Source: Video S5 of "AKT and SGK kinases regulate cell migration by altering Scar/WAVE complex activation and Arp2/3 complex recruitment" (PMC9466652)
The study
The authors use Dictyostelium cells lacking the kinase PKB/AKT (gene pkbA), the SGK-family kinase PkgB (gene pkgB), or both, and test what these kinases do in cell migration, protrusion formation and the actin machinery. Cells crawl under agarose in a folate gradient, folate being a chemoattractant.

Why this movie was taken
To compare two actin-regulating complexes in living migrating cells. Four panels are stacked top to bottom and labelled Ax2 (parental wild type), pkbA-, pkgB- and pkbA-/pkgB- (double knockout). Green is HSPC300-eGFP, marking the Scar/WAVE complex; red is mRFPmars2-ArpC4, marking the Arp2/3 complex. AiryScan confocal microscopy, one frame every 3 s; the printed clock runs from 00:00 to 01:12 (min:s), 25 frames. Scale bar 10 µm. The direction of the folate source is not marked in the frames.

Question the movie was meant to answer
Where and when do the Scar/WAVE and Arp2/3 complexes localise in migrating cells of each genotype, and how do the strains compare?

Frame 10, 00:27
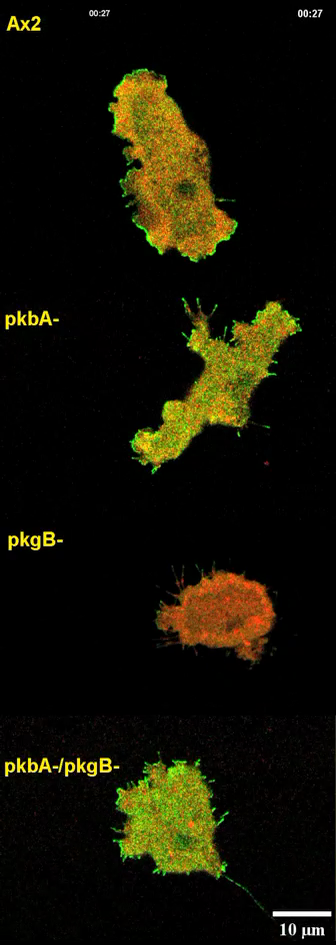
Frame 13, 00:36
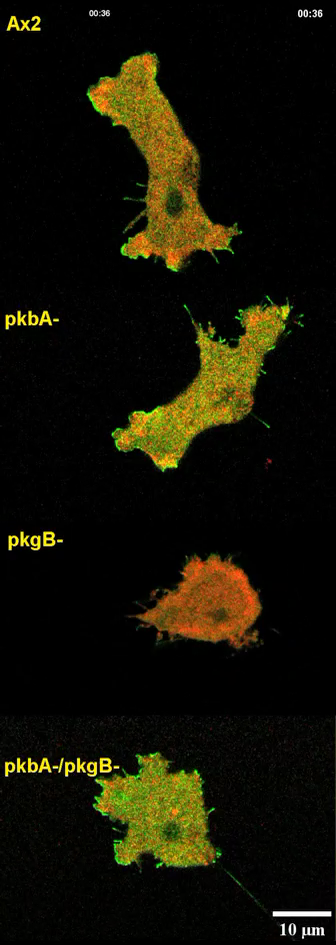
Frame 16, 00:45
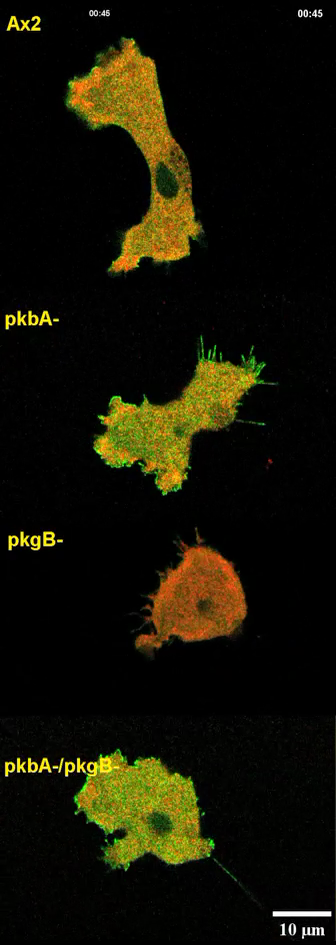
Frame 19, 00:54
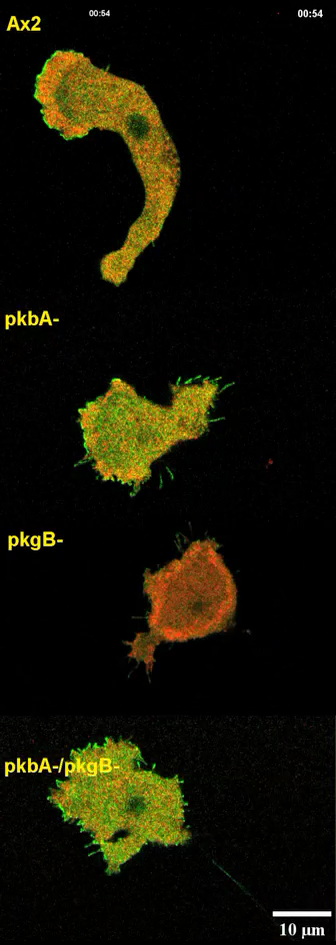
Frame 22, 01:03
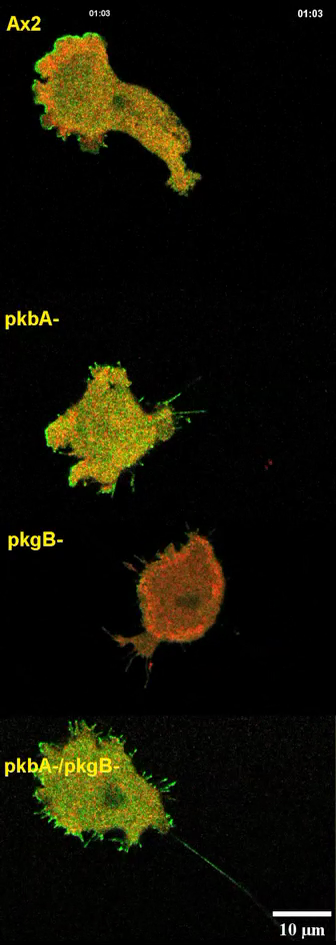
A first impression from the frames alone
The pkbA- cell keeps Scar/WAVE on an end while it withdraws, whereas Ax2 loses it before withdrawing. Seen: the pkbA- end that retracts from about 00:42 still carries bright HSPC300 on its cap and a fan of fibres throughout. The Ax2 losing end is smooth and HSPC300-poor by about 00:48-00:54, before its fast recoil from 00:57. Inference: PKB may be needed to clear or inactivate Scar/WAVE on a losing pseudopod, which would explain why competing lobes persist in pkbA-. The Ax2 timing is partly confounded by a focus shift near 00:45.

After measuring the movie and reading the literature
Retracting mutant end also loses its Scar/WAVE rim
In the one PKB-lacking cell filmed, the actin regulator Scar/WAVE largely leaves the rim of the losing end as that end starts to pull back, and what stays bright is a set of thin trailing fibres that are labelled just as strongly in the normal cell.

The idea that PKB clears Scar/WAVE from losing pseudopods cannot be tested causally here: there is one cell and one followed losing end per strain, no membrane marker, no Rac reporter and no perturbation. The descriptive part can be checked, and most of it does not hold.

The first reader saw a pkbA- end withdrawing while still bright for HSPC300, against an Ax2 end that dimmed before recoil. With the body separated from thin fibres, the pkbA- rim is enriched at frame 11 (1.38 times interior), falls as the tip stops (1.21 at frame 12) and is about interior level at frames 14-15 (0.95, 0.89; 0.82-1.02 in six of six settings). Some settings show a partial rebound to 1.2 at frames 16-18, so loss is large but perhaps not complete. The Ax2 rim reaches a similar level at frame 15, about 15 s before fast recoil, although its foot is already narrowing. The lead in pkbA- is 3-6 s. That difference is one event each, and Ax2 has a focus change.

What remains bright is a fan of fibres. They are not brighter than in Ax2: 0.46 of interior (17 fibre-frames in the event) versus 0.51 (29 in Ax2; p=0.15). The pkbA- cell simply has more, 3.32 against 1.16 per frame. Fibres are richer in green than red in four of four cells, and appear on Ax2 in this movie and in the paper's Fig 4A and 5A. Whether the label reflects membrane or specific binding is untested.

One measurement goes against me. On an absolute threshold, withdrawing edge carries a strong rim at 0.00 of points in Ax2 and 0.01 in pkbA-. Scaled to each cell's own advancing rim, it is 0.000 in Ax2, 0.038 in pkbA-, 0.075 in pkgB- and 0.092 in the double mutant. Mutants may therefore clear their edges slightly less cleanly, or their weak rims and fibre roots may cross the lower threshold. Since pkgB- cells still have PKB, it is not specific to PKB.

The paper's own counts, about ten cells per strain, point away from prolonged Scar in pkbA-: longest patches 20.1 versus 32.9 s, mean unchanged, pseudopod lifetime equal. Scar held at a rear is established for WASP mutants, and longer patches for phosphorylation-deficient Scar.

Conclusion: fibres seen; retained cap not confirmed (0 of 1); the PKB-clearing mechanism not supported. Slower detachment could explain the larger fan (authors raise it) but is inference.

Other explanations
1. PKB clears Scar/WAVE from losing pseudopods. For: shorter lead before recoil (1 event each); strain-scaled residue 0.038 vs 0.000 (1 cell each). Against: rim at interior level by f14-15; the residue is larger in pkgB- (0.075), which still has PKB, so it is not specific to PKB loss; the source's longest patch lifetime is shorter in pkbA- (20.1 vs 32.9 s), mean unchanged (8.6 vs 8.8 s), pseudopod lifetime unchanged. About 0.06.
2. Slower detachment or stickier ends giving more fibres. For: 3.32 vs 1.16 fibres per frame (1 cell each); authors offer poor detachment or enhanced adhesion for rear F-actin in pkbA-. Against: adhesion not measured; the other mutants also have more fibres. About 0.35 as the cause of the larger fan; compatible with the best explanation.
3. Geometry and display: thin fibres are membrane-rich and Arp2/3-poor, so they look green. For: green:red excess about 2.0-2.5 in 4 of 4 cells. Against: no membrane marker to test it. About 0.5 as the source of fibre colour.
4. Ax2 focus shift. Ax2 interior green rises from 101 to 130 over f13-18 and lowers the ratio, so Ax2 timing is approximate. About 0.3 as part of the timing difference.

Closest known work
Nearest: PMC9466652 (source; passages and figures opened): same strains and marker, Scar patch lifetimes not longer in pkbA-; differs in not analysing losing ends or fibres.
PMC6926487 (Amato 2019; passages opened): wasA- cells accumulate SCAR and active Rac at an enlarged rear, with a retraction defect. Same type of phenotype as claimed, but from loss of WASP.
PMC7425996 (Singh 2020; passages opened): phosphorylation-deficient Scar patches last 13.7 vs 8.2 s; phosphorylation as a pseudopod timer. The source reports phosphorylation largely unaffected in single mutants.
PMC5800805 (Davidson 2018; passages opened): filopods in scar/wasp mutants carry dDia2 and VASP at their tips; HSPC300 on retraction fibres not reported in the passages read.
Seven searches surfaced no paper on PKB clearing Scar from a losing pseudopod. What is left as new: only the unreplicated lead-time difference and small residue, not a finding.

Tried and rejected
Panel-cropped segmentation clipped the pkbA- end; replaced by whole-frame components. Six segmentation settings did not restore a bright retained rim, though some show a partial rebound at f16-18. Fibre-brightness difference, event fibres vs Ax2: none found. Saturation: few green pixels at 250+ in the Ax2 and pkbA panels (13-98), partly label text. Other losing ends show no pkbA- excess: pkbA- lower right f1-9 0.92-1.20; Ax2 upper right f1-9 1.00-1.33. Absolute threshold gave no residue, strain-scaled threshold gave a small one; both are reported.

